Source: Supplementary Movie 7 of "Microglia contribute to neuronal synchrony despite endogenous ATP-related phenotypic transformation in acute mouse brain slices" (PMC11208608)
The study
The authors cut living brain slices from mice, keep them for hours, and test how microglia, the brain's resident immune cells, behave in them and what extracellular ATP and two microglial receptors, P2Y12R and CX3CR1, have to do with it.

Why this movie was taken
It films microglia and extracellular ATP together, by two-photon microscopy, in cortex slices from adult CX3CR1-cre/tdTomato mice. Red is tdTomato in microglia. Green is a virus-delivered ATP sensor on neurons, brighter when extracellular ATP rises. Columns: Ctrl, untreated; PSB, PSB0739 (4 µM, blocks P2Y12R); AZD, AZD8797 (10 µM, inhibits CX3CR1). Row labels give the authors' class of ATP event: surge (top and middle rows) or flash (bottom row), sorted by event intensity, duration and area. Panels are cropped fields, apparently maximum projections of three planes 4 µm apart. The printed clock runs from 00:00 to 10:00, taken as minutes:seconds because the paper describes 10 min recordings. Scale bar 10 µm.

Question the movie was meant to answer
What do microglial processes do around local changes in extracellular ATP, and does blocking either receptor make a difference?

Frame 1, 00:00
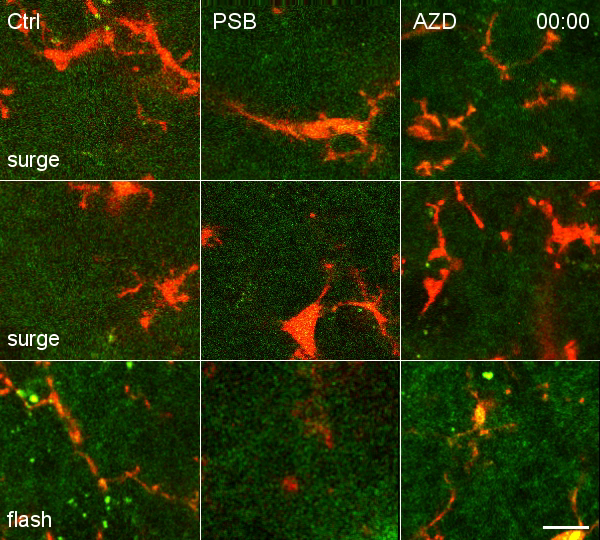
Microglia in these cortical slices patrol the tissue by extending and retracting fine processes, and the movie asks how those processes respond when ATP rises locally outside the cells. Neurons, astrocytes and damaged cells can all release ATP. In other work, surface enzymes convert it to ADP, which activates microglial P2Y12R, a Gi-coupled receptor that steers processes toward the source. CX3CR1 instead binds fractalkine, made largely by neurons, so AZD8797 tests a second neuron-to-microglia signal, while PSB0739 tests the purinergic one.

At the start, no panel shows an obvious broad ATP event: the neuronal sensor gives a dim, grainy background, probably resting ATP plus noise. Small bright spots, clearest in the control flash field, could be brief ATP release, sensor aggregates or autofluorescent material, and only their persistence will tell. The tdTomato-filled microglia keep branches in all three conditions. Some are thick or bulb-tipped, and one PSB-treated cell has processes curved around an unlabelled space, perhaps a neighbouring cell body or neuropil. Many branches look detached, probably because thin projections and crops miss their connections. Shape differs between fields within each condition, so it cannot yet be credited to the drugs; process movement relative to ATP is what matters next.

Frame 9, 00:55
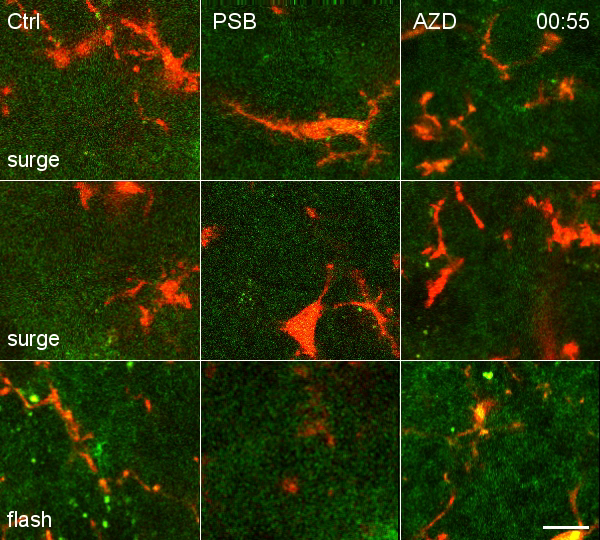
In the control flash field, extracellular ATP rises locally beside a microglial branch: the neuronal sensor brightens in a patch a few micrometres wide, faint at 00:48 and clear by 00:55. That contact-scale spread suggests a small release whose ATP is diluted and broken down nearby, though the source is not visible. A short side projection points from the branch toward that side, but it was already there at 00:27, before ATP rose, so it cannot be a response. Two weak rises sit at field margins: one at the edge of the upper control surge field, present from 00:14 and only slightly fainter now, and one at the lower edge of the middle control field from 00:48.

Microglia meanwhile keep remodelling without any broad surge. In the middle control field, one thin process lengthens into dim neuropil, and AZD-treated tips also change shape, so blocking CX3CR1 has not stopped movement. PSB-treated cells keep their main branches, with only small tip changes. Most of the compact bright spots in the control flash field persist, making aggregates or autofluorescent material likelier than brief ATP release.

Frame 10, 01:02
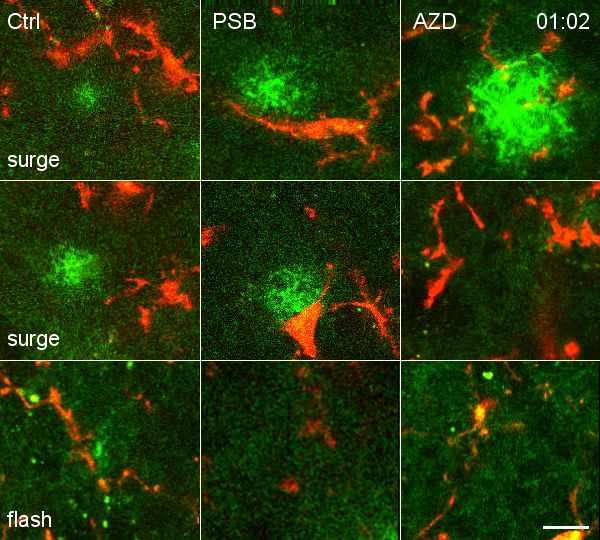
Extracellular ATP now rises in all six surge fields. In five it goes from near background to a roughly round cloud within about 7 s; in the middle AZD field a weaker haze forms beside the microglial arbour at the field's edge. These are separate recordings, so the shared onset probably means the clips were aligned to the event. The compact shape fits release from a small source followed by diffusion, with dilution and enzymatic breakdown limiting the spread. The lacy texture probably reflects sensor on neuronal membranes wrapping around unlabelled structures.

Clouds form under PSB and AZD too, so ATP release needs neither receptor's signalling. Halo included, they range from about 8 µm across in the upper control field to nearly 30 µm in the upper AZD field, but single examples cannot tie size to drug. The control flash is still growing, roughly doubling its area.

Some microglia border the clouds, and AZD-treated processes lie within one, but none has clearly extended toward ATP. Microglial processes typically advance only micrometres per minute, so seconds are too short to judge.

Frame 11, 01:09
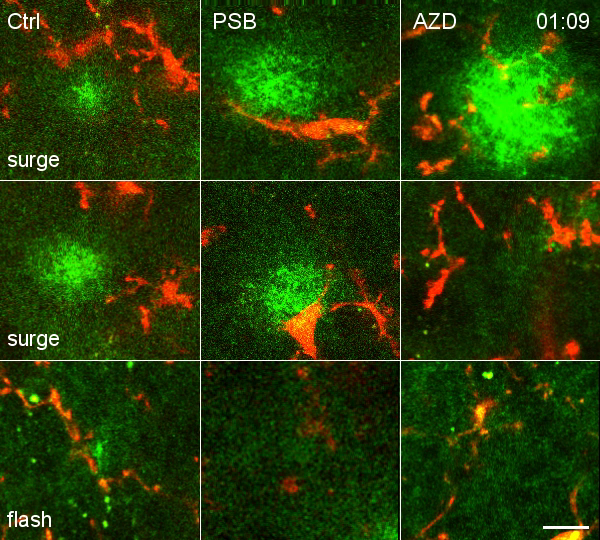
The ATP surges are still growing, so extracellular ATP now reaches more tissue around each source. Every cloud enlarges in this one step: the upper PSB cloud from about 18 to 25 µm across, meeting the neighbouring microglial process; the small upper control cloud from about 8 to 13 µm while its core brightens by more than half; and the middle control and PSB clouds alike. The upper AZD cloud gains a softer rim and fills in, and the weak haze in the middle AZD field also strengthens and spreads beside its microglia.

Free ATP would diffuse tens of micrometres in 7 s, so a single puff should thin out quickly. Bright centres with slowly advancing edges instead suggest that release continues against dilution and breakdown, although slow ATP unbinding from the sensor could also prolong the signal. The control flash brightens further beside its branch.

Microglial processes next to or within the clouds hold their positions in every condition. Contact with ATP has therefore not yet produced visible extension, even in controls, so this interval cannot reveal a drug effect.

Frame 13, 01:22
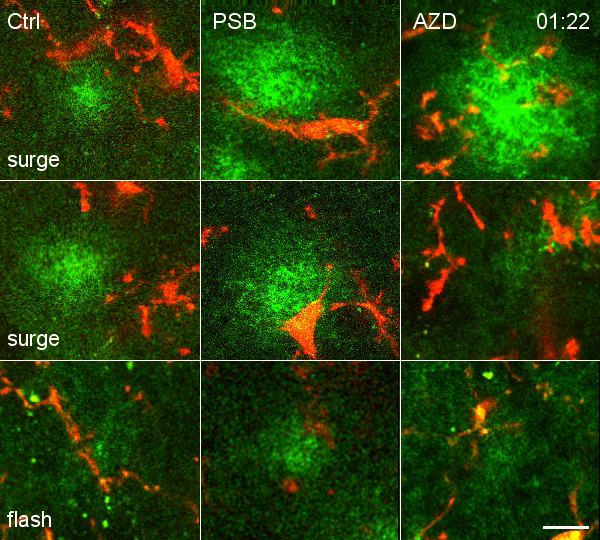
Extracellular ATP is now spreading and starting to thin out in the largest surges. The upper AZD cloud begins to dim, while the middle control and both PSB clouds gain wider, softer halos. Their centres stay brightest, so release has probably slowed rather than stopped, with diffusion and breakdown starting to win, though slow unbinding from the sensor could also sustain them.

Short ATP rises behave differently. The control flash is brightest and widest at 01:15 and has halved by 01:22. The AZD flash appears as a compact spot at 01:15 and also halves by 01:22, spreading to a faint haze; the PSB flash peaks at 01:15 beside a microglial process and dims more slowly. Such sequences fit brief releases that disperse. A second cloud forms across the process from the first in the upper PSB field, probably from a separate source, while the middle AZD haze keeps strengthening.

Microglia give first hints of orienting. In the controls, two endings facing the middle cloud round into bulbs and a small ending appears at the rim of the upper cloud. Within the upper AZD cloud, one process starts to fan into fine branches. PSB-treated processes hold their positions.

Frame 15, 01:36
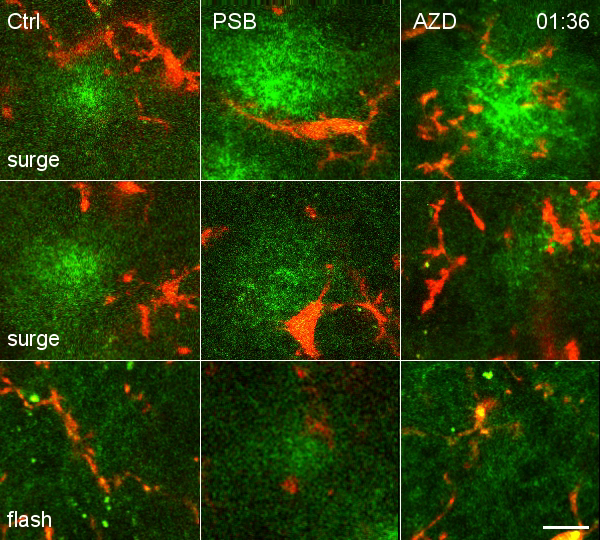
Microglia with CX3CR1 inhibited are now moving into an ATP surge from several sides. In the upper AZD field, endings on three sides of the cloud each shift about 1 µm toward its centre within 14 s, and on the fourth a process fans out to nearly twice its area. Such coordinated inward movement fits attraction better than routine probing, though attraction to ADP made from the ATP is inferred.

ATP is being cleared at very different rates. The middle PSB cloud loses about half its signal in 14 s and becomes lacy, and the upper AZD cloud loses much of its outer zone while its core stays bright. The upper PSB and upper control clouds hardly change, and the middle control cloud fades slowly. Because the same sensor can dim this quickly, slow unbinding is now a weaker explanation for the lasting clouds. Prolonged release or locally slow clearance is likelier, although very high ATP could keep the sensor saturated. The two PSB surges differ strongly, so decay rate cannot be assigned to P2Y12R block.

The control flash is gone, but a short microglial bud now projects from the branch into its territory. The PSB flash, at about half its peak, draws no process, and the middle AZD haze is still near its maximum.

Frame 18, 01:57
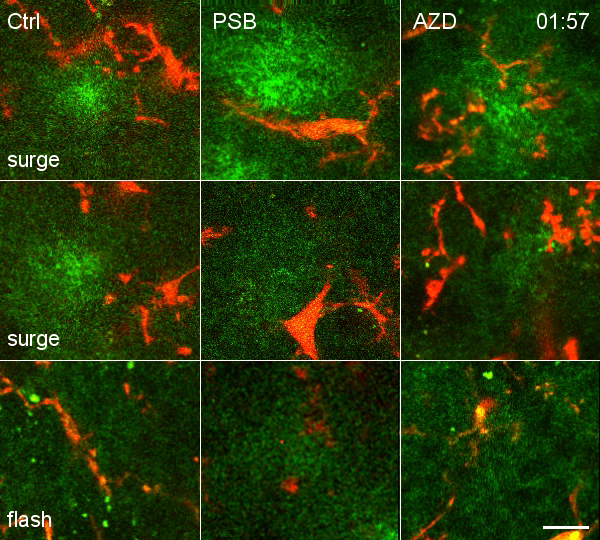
Microglia with CX3CR1 inhibited have closed in on the upper AZD source as its ATP fails. Since about 01:15 the endings on three sides have advanced roughly 2-3 µm toward the centre and the fourth process has fanned to about three times its area, so microglia fill about a fifth of the zone 3-6 µm from the centre, up from a few per cent. The ATP core holds until about 01:43 and is a dim, lacy patch by 01:57. A plateau followed by a quick fall suggests that release stopped, or nearly so, and that diffusion and surface enzymes then cleared the ATP, or that a saturated sensor came back into range.

Controls respond more sparsely: three small endings now lie along the rim of the persistent upper cloud, and the bud in the former control flash becomes a bulb about 2 µm across.

The upper PSB cloud stays bright with slight dimming, yet the neighbouring process sends nothing into its core. The middle PSB cloud and the PSB flash approach background; beside the former, the upward process thickens but its tip stays in place. The middle control cloud fades slowly. P2Y12R block is thus the condition without a visible approach so far.

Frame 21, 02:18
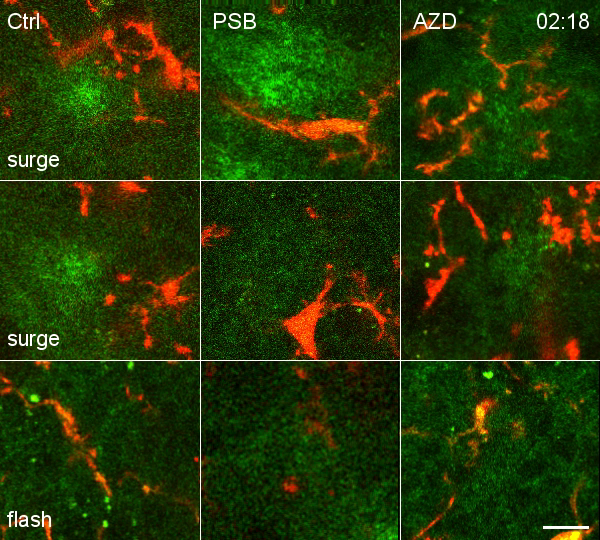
Extracellular ATP in the upper AZD surge is now nearly cleared: its central patch falls to a faint haze over about 20 s, so any remaining release is small. The AZD-treated endings stop advancing but stay at their inward positions, as expected if the attractant has gone and withdrawal is slower than approach.

The upper PSB cloud finally starts to weaken, mainly around its centre, but stays well above background. The small upper control cloud loses little and the middle control cloud keeps fading slowly, while the middle PSB surge and PSB flash are close to background. The middle AZD field keeps its weak haze, and a nearby process tip begins to lengthen beside it.

Control microglia keep gathering slowly. The small endings at the rim of the upper cloud persist, one enlarging into a distinct bulb, and the two bulbs facing the middle cloud remain without clearly advancing. In other work, processes take about 8-15 min to converge fully on an ADP pipette or laser lesion in slices (PMC6916289), so the slow start is not unusual. PSB-treated cell bodies and main branches hold position, and no process enters either surge.

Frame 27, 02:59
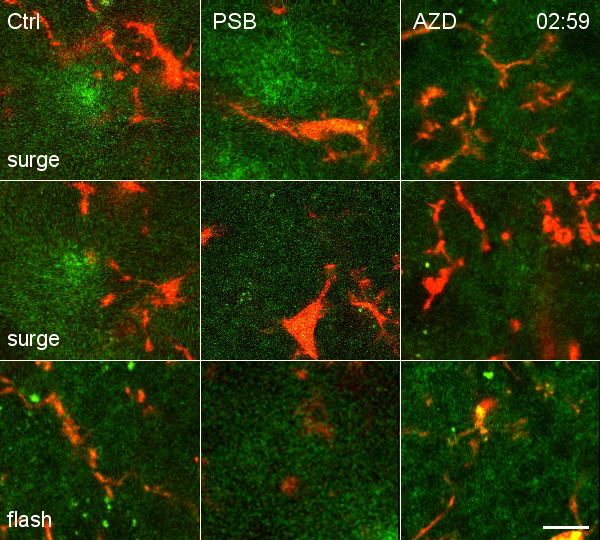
Control microglia now advance on the middle surge. An ending facing the cloud shifts about 3 µm toward it in roughly 40 s, and a thin strand joins it to the cell. A separate faint tip also emerges at the edge of the brightest ATP and sharpens. Both fit ADP, made as ATP is broken down, steering processes through P2Y12R, though the second tip could have entered the imaged planes from above or below. The upper control field gains a fainter microglial patch just beyond its persistent ATP core. The bulb in the former control flash territory persists more than a minute after the ATP went.

The upper AZD endings thin out near the former centre, where their coverage falls by almost half, so the approach relaxes once ATP is gone. In the middle AZD field, a process lengthens another 2-3 µm as the haze beside it fades, which could be a weak response.

The upper PSB cloud dims clearly by 02:59, so supply is finally failing there, but the neighbouring cell has sent no process into its core during two minutes of raised ATP. In the middle PSB field, a thin arched branch breaks up, so these cells remodel without approaching.

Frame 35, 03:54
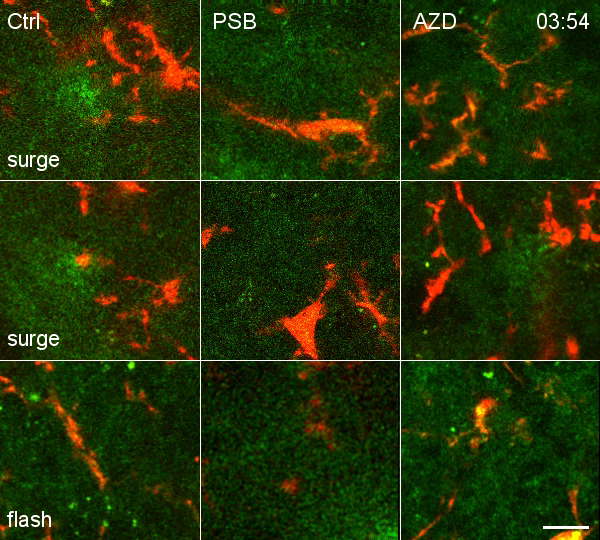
A control microglial tip now occupies the heart of an ATP surge, strengthening the case for attraction. In the middle control field, the faint tip at the cloud's edge shifts 1-2 µm inward and becomes a bright bulb beside the remaining ATP, as expected for P2Y12R-guided growth. Entry from another plane could still contribute to its brightening, and the neighbouring ending that had advanced fades, so convergence is not general. In the upper control field, a microglial patch sharpens beside the persistent core.

The bulb in the former control flash territory merges back into its branch by about 03:30, while a longer arm below it fades. A bud that forms at a brief ATP rise and is then reabsorbed looks like a small, transient response, though one event cannot exclude chance.

The AZD flash field releases ATP again at 03:13, more weakly and gone by about 03:34, and no process enters the site. In the middle AZD field, a new ATP rise forms beside microglia at about 03:33 and is near its peak at 03:47. In the upper AZD field, a branch spreads into fine fingers, so remodelling continues after ATP clears.

The upper PSB cloud approaches background without any process entering its core. That fits impaired attraction, but needs replication.

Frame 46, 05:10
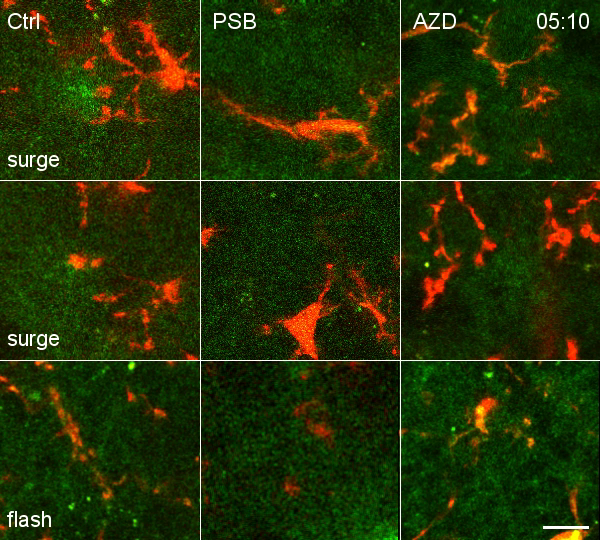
In control tissue, several microglial endings now gather around a lasting ATP source, the best control evidence so far for attraction. In the upper field, a bulb on the cell-facing side shifts about 4 µm toward the core over 76 s, and a second ending below it thickens as the core slowly dims. The gradual advance fits P2Y12R-guided extension better than sudden entry from another plane. In the middle field, the bulb stays near the centre, although the ATP cloud has almost gone, so arrival outlasts the sensor signal. The control flash branch has now largely withdrawn from the former flash territory.

The middle AZD field releases its brightest ATP cloud yet, starting at 04:01 beside its previous rise, peaking near 04:15-04:22 and almost cleared by 05:10. A neighbouring process tip forks as the cloud fades, but its arms diverge without entering the centre, so this event lasted about a minute without drawing microglia in.

PSB-treated cells reshape fine branches, yet none enters a former surge centre.

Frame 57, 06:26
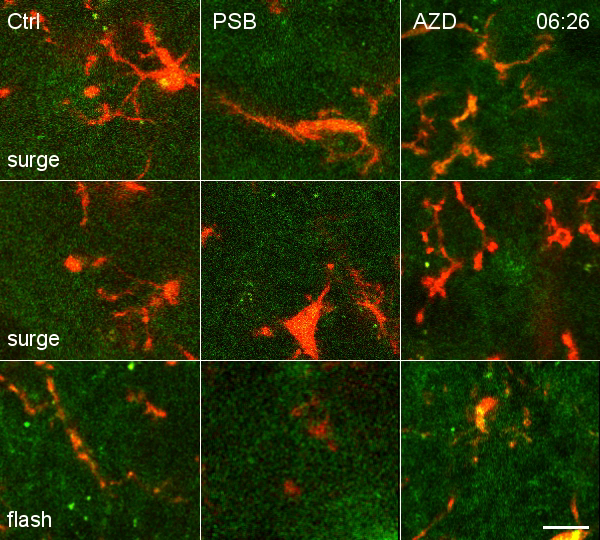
In the upper control field, a microglial tip keeps advancing on the ATP source until it fails. The bulb moves another 2-3 µm into the core, which had already fallen to under half its peak by 05:10, holds there until about 05:52 and is near background by 06:26. The last, faster fall coincides with the bulb's arrival. Contact might help end the signal, since microglia carry CD39, which degrades ATP and ADP (PMC7290360), but a source already running down may simply have finished. The middle control bulb rounds up and stays at its old surge site, so the tip remains after ATP clears.

Near another control branch, a patchy ATP flash appears at 06:12 and is largely gone by 06:26, too recent to tell whether the branch beside it is responding.

The middle AZD field releases ATP weakly again at about 05:17 and 06:26, beside the same forked process. Its arms become rounded but do not enter the source, and another process grows a thin bulb-tipped extension away from it, so these weak rises draw no approach. PSB-treated cells change only fine tips and leave their former surge centres empty.

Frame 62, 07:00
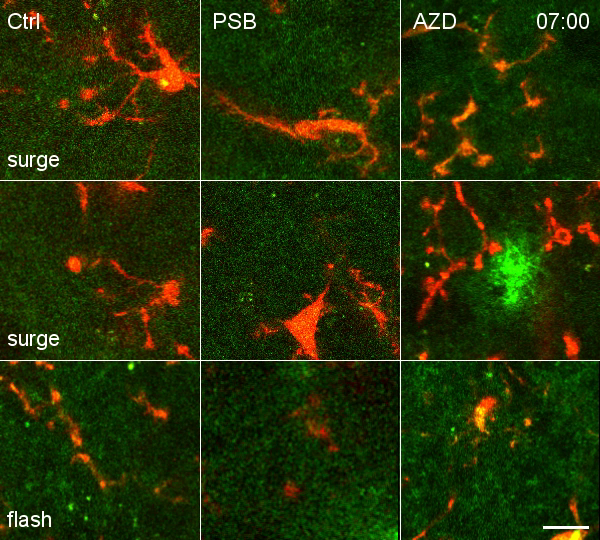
With CX3CR1 inhibited, tissue in the middle AZD field now releases ATP strongly. The haze beside the forked process builds continuously from 06:26, slowly at first and then steeply after 06:47, to a bright cloud about 11 by 17 µm by 07:00. This accelerating build-up, lengthening toward one side in the last step, suggests increasing release or recruitment of a neighbouring source, because a single puff would thin as it spread. Its recurrence here points to one unstable source, though which cell is unknown. The forked tips touching its edge hold still, while a nearby microglial arm lengthens about 1 µm, too little and too soon to judge attraction.

In the control flash field, a short side branch grows about 2 µm from the branch toward the site of the 06:12 flash and ends in a small bulb by 07:00. This is a second control branch to bud toward a brief ATP rise, though routine probing could do the same.

In the upper control field, the bulb at the cleared source shrinks slightly and a smaller ending sharpens beyond it. The middle bulb stays put as a strand running toward it thickens and a neighbouring branch fades. PSB-treated tips rearrange, but the surge centres remain empty.

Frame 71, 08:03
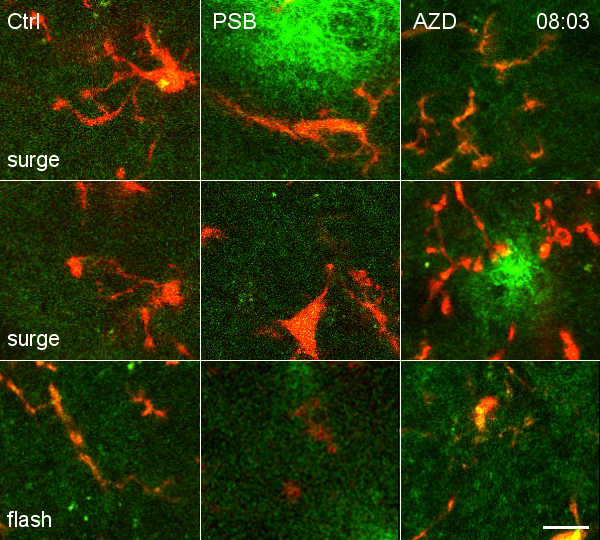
Tissue in the upper PSB field releases ATP again, this time over a larger area. The cloud is absent at 07:21, appears at the field's edge at 07:28 and exceeds 35 µm by 08:03, when it runs past the edge and its halo reaches the microglia below. Continued growth for about 35 s suggests sustained release or recruitment of neighbouring sources. Rounded dark gaps within it are probably sensor-free cell bodies. The microglial processes barely move.

The middle AZD cloud broadens until about 07:28 and then holds its size, its signal easing only slightly by 08:03. Nearby microglial endings swell into bulbs, the forked tip edges about 2 µm into the ATP, and an ending on the opposite side moves about 1 µm closer. This is the second AZD surge to draw processes in, so attraction probably does not require CX3CR1.

In the upper control field, thin strands now link the bulbs to the cell, confirming them as branch endings rather than fragments. The middle control bulb elongates but remains at its old surge site, and the short bud facing the 06:12 control flash has retracted by 07:55.

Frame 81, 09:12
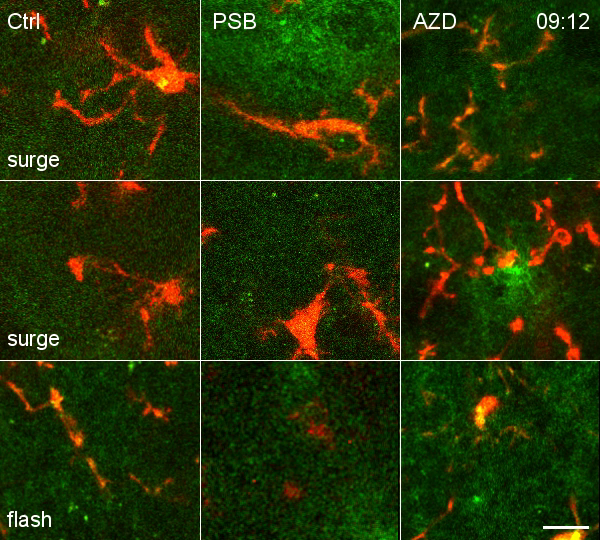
Microglia with CX3CR1 inhibited now converge on the ATP source. In the middle AZD field, the nearest bulb pushes about 2-3 µm into the core, bulbs beside it shift the same way, and the opposite process advances a similar distance until its tip borders the ATP. This steady, many-sided approach makes attraction without CX3CR1 signalling much likelier, probably guided by P2Y12R. The cloud contracts as the endings arrive, so they might help degrade ATP or shield the source, but weakening release would look the same.

The upper PSB cloud fades steadily to a haze as release fails and ATP disperses. Although ATP was stronger and broader there, the nearby microglia keep their positions and send no process into it, over a delay that sufficed for convergence under AZD. This supports a need for P2Y12R, though one cell cannot establish it.

The middle control bulb stays at its cleared site while a side branch withdraws, so remodelling is selective.

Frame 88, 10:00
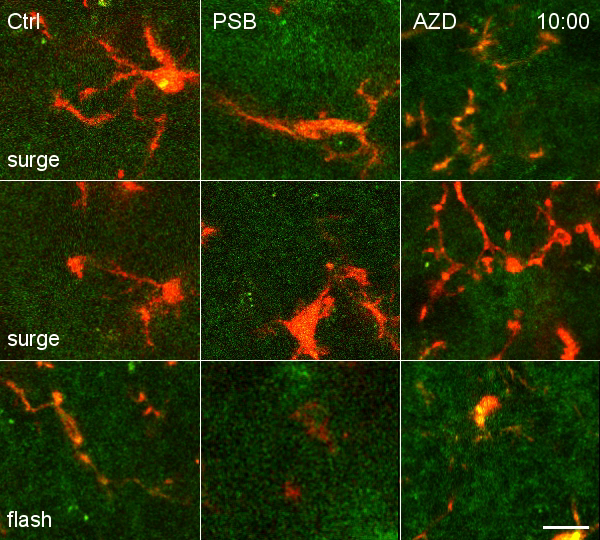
Microglia with CX3CR1 inhibited now hold the ATP source in the middle AZD field as its release fails. The leading bulb becomes a compact ball at the former core, the opposite ending comes to within about 1 µm of it, and a small bulb appears above. The core, already less than half its peak at 09:12, falls to a weak haze by about 09:39. The decline began well before the bulb entered but is steepest now, so microglial CD39 could speed it, although a spent source remains equally possible. In the AZD flash field, an ATP spot that appeared at 09:12 is almost gone by 09:32 and draws no process.

The upper PSB cloud fades toward background without a process entering it. The cells below still remodel: a tiny bud forms, and processes curl into a near-complete loop. P2Y12R block therefore spares motility but probably impairs directed growth, as it did in slices supplied with ATP from a pipette (PMC5783715).

In controls, the middle bulb stays at its old site, while an upper arm loses its cell-facing end. Overall, processes entered surges in control and AZD fields but not PSB fields. Only control flashes drew a bud, so CX3CR1 could still matter for small signals; so few selected events cannot establish either effect.

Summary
Microglia survey slice tissue with motile processes, and local ATP release can redirect them; in other work, ADP made from ATP does this through P2Y12R. At 01:02, ATP rose in all six surge fields, five as clear clouds and the middle AZD field as a weaker haze; the shared onset probably reflects clip alignment. The clouds lasted from about one to more than five minutes, suggesting different release durations or clearance rates.

Microglia answered first in the upper AZD field: between 01:15 and 01:57, endings on three sides moved 2-3 µm inward and a fourth process fanned out, then relaxed after the ATP cleared. Control endings moved more slowly, gathering at the upper cloud's rim by 01:57, occupying the middle source by 03:54 and the upper source by 06:26; bulbs remained after ATP faded. Under AZD, the middle field released ATP repeatedly, most strongly from 06:40, and endings converged by 09:12. PSB-treated microglia kept remodelling but entered neither surge core, even when the upper field released ATP again from 07:28.

Flashes were brief. A control branch formed a bud in the first flash's territory (01:36 to about 03:30) and another toward the 06:12 flash, whereas PSB and AZD flashes drew no process.

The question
Partly answered. Control processes approach sustained ATP surges over minutes and form bulbs at the source (02:59, 03:54, 05:10, 06:26), and extend small, transient buds at flashes (01:36, 07:00). PSB-treated processes stay motile but do not enter surge cores or the flash site (01:57, 02:59, 08:03-10:00), consistent with P2Y12R being needed for directed growth rather than for motility, as found with the same blocker in slices given ATP from a pipette (PMC5783715). AZD-treated processes enter both surges (01:36-01:57 and 08:03-10:00), so surge attraction does not seem to require CX3CR1. A partial role is not excluded: no AZD flash drew a process, and Cx3cr1-deficient microglia extended less toward ATP in young hippocampal slices (PMC4379915). ATP rises occur in all conditions, so neither receptor is essential for release. With two surge fields and one flash field per condition, unequal events, selected crops and possible movement between planes, the movie cannot establish or quantify drug effects.

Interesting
1. Some tissue releases ATP repeatedly: the middle AZD field from 01:02, 03:33, 04:01 and 06:26, with a weak rise near 05:17; the upper PSB field again from 07:28; and the AZD flash field at 01:15 and 03:13. Clouds that grow for 20-35 s suggest an unstable source or recruited neighbours. Recurrence is clear; its cause is unknown. Image astrocyte or neuronal calcium alongside ATP, block release channels, and vary laser power to test for damage.

2. The middle control bulb stays at its source through 10:00, after ATP has faded by about 06:12, whereas the upper AZD endings and the control flash buds withdrew within minutes. Residual ADP, adhesion or a damaged target could hold it. Persistence is fairly certain, its cause is not. Add an ADP sensor, label damaged structures, or apply apyrase after arrival.

3. ATP falls fastest around microglial arrival in the upper control (05:52-06:26) and middle AZD (08:44-09:39) fields, but both signals were already declining before contact, and PSB clouds cleared with no process in their cores. Contact might speed breakdown through CD39; confidence is low. Compare decay of matched ATP puffs with CD39 blocked or microglia depleted.

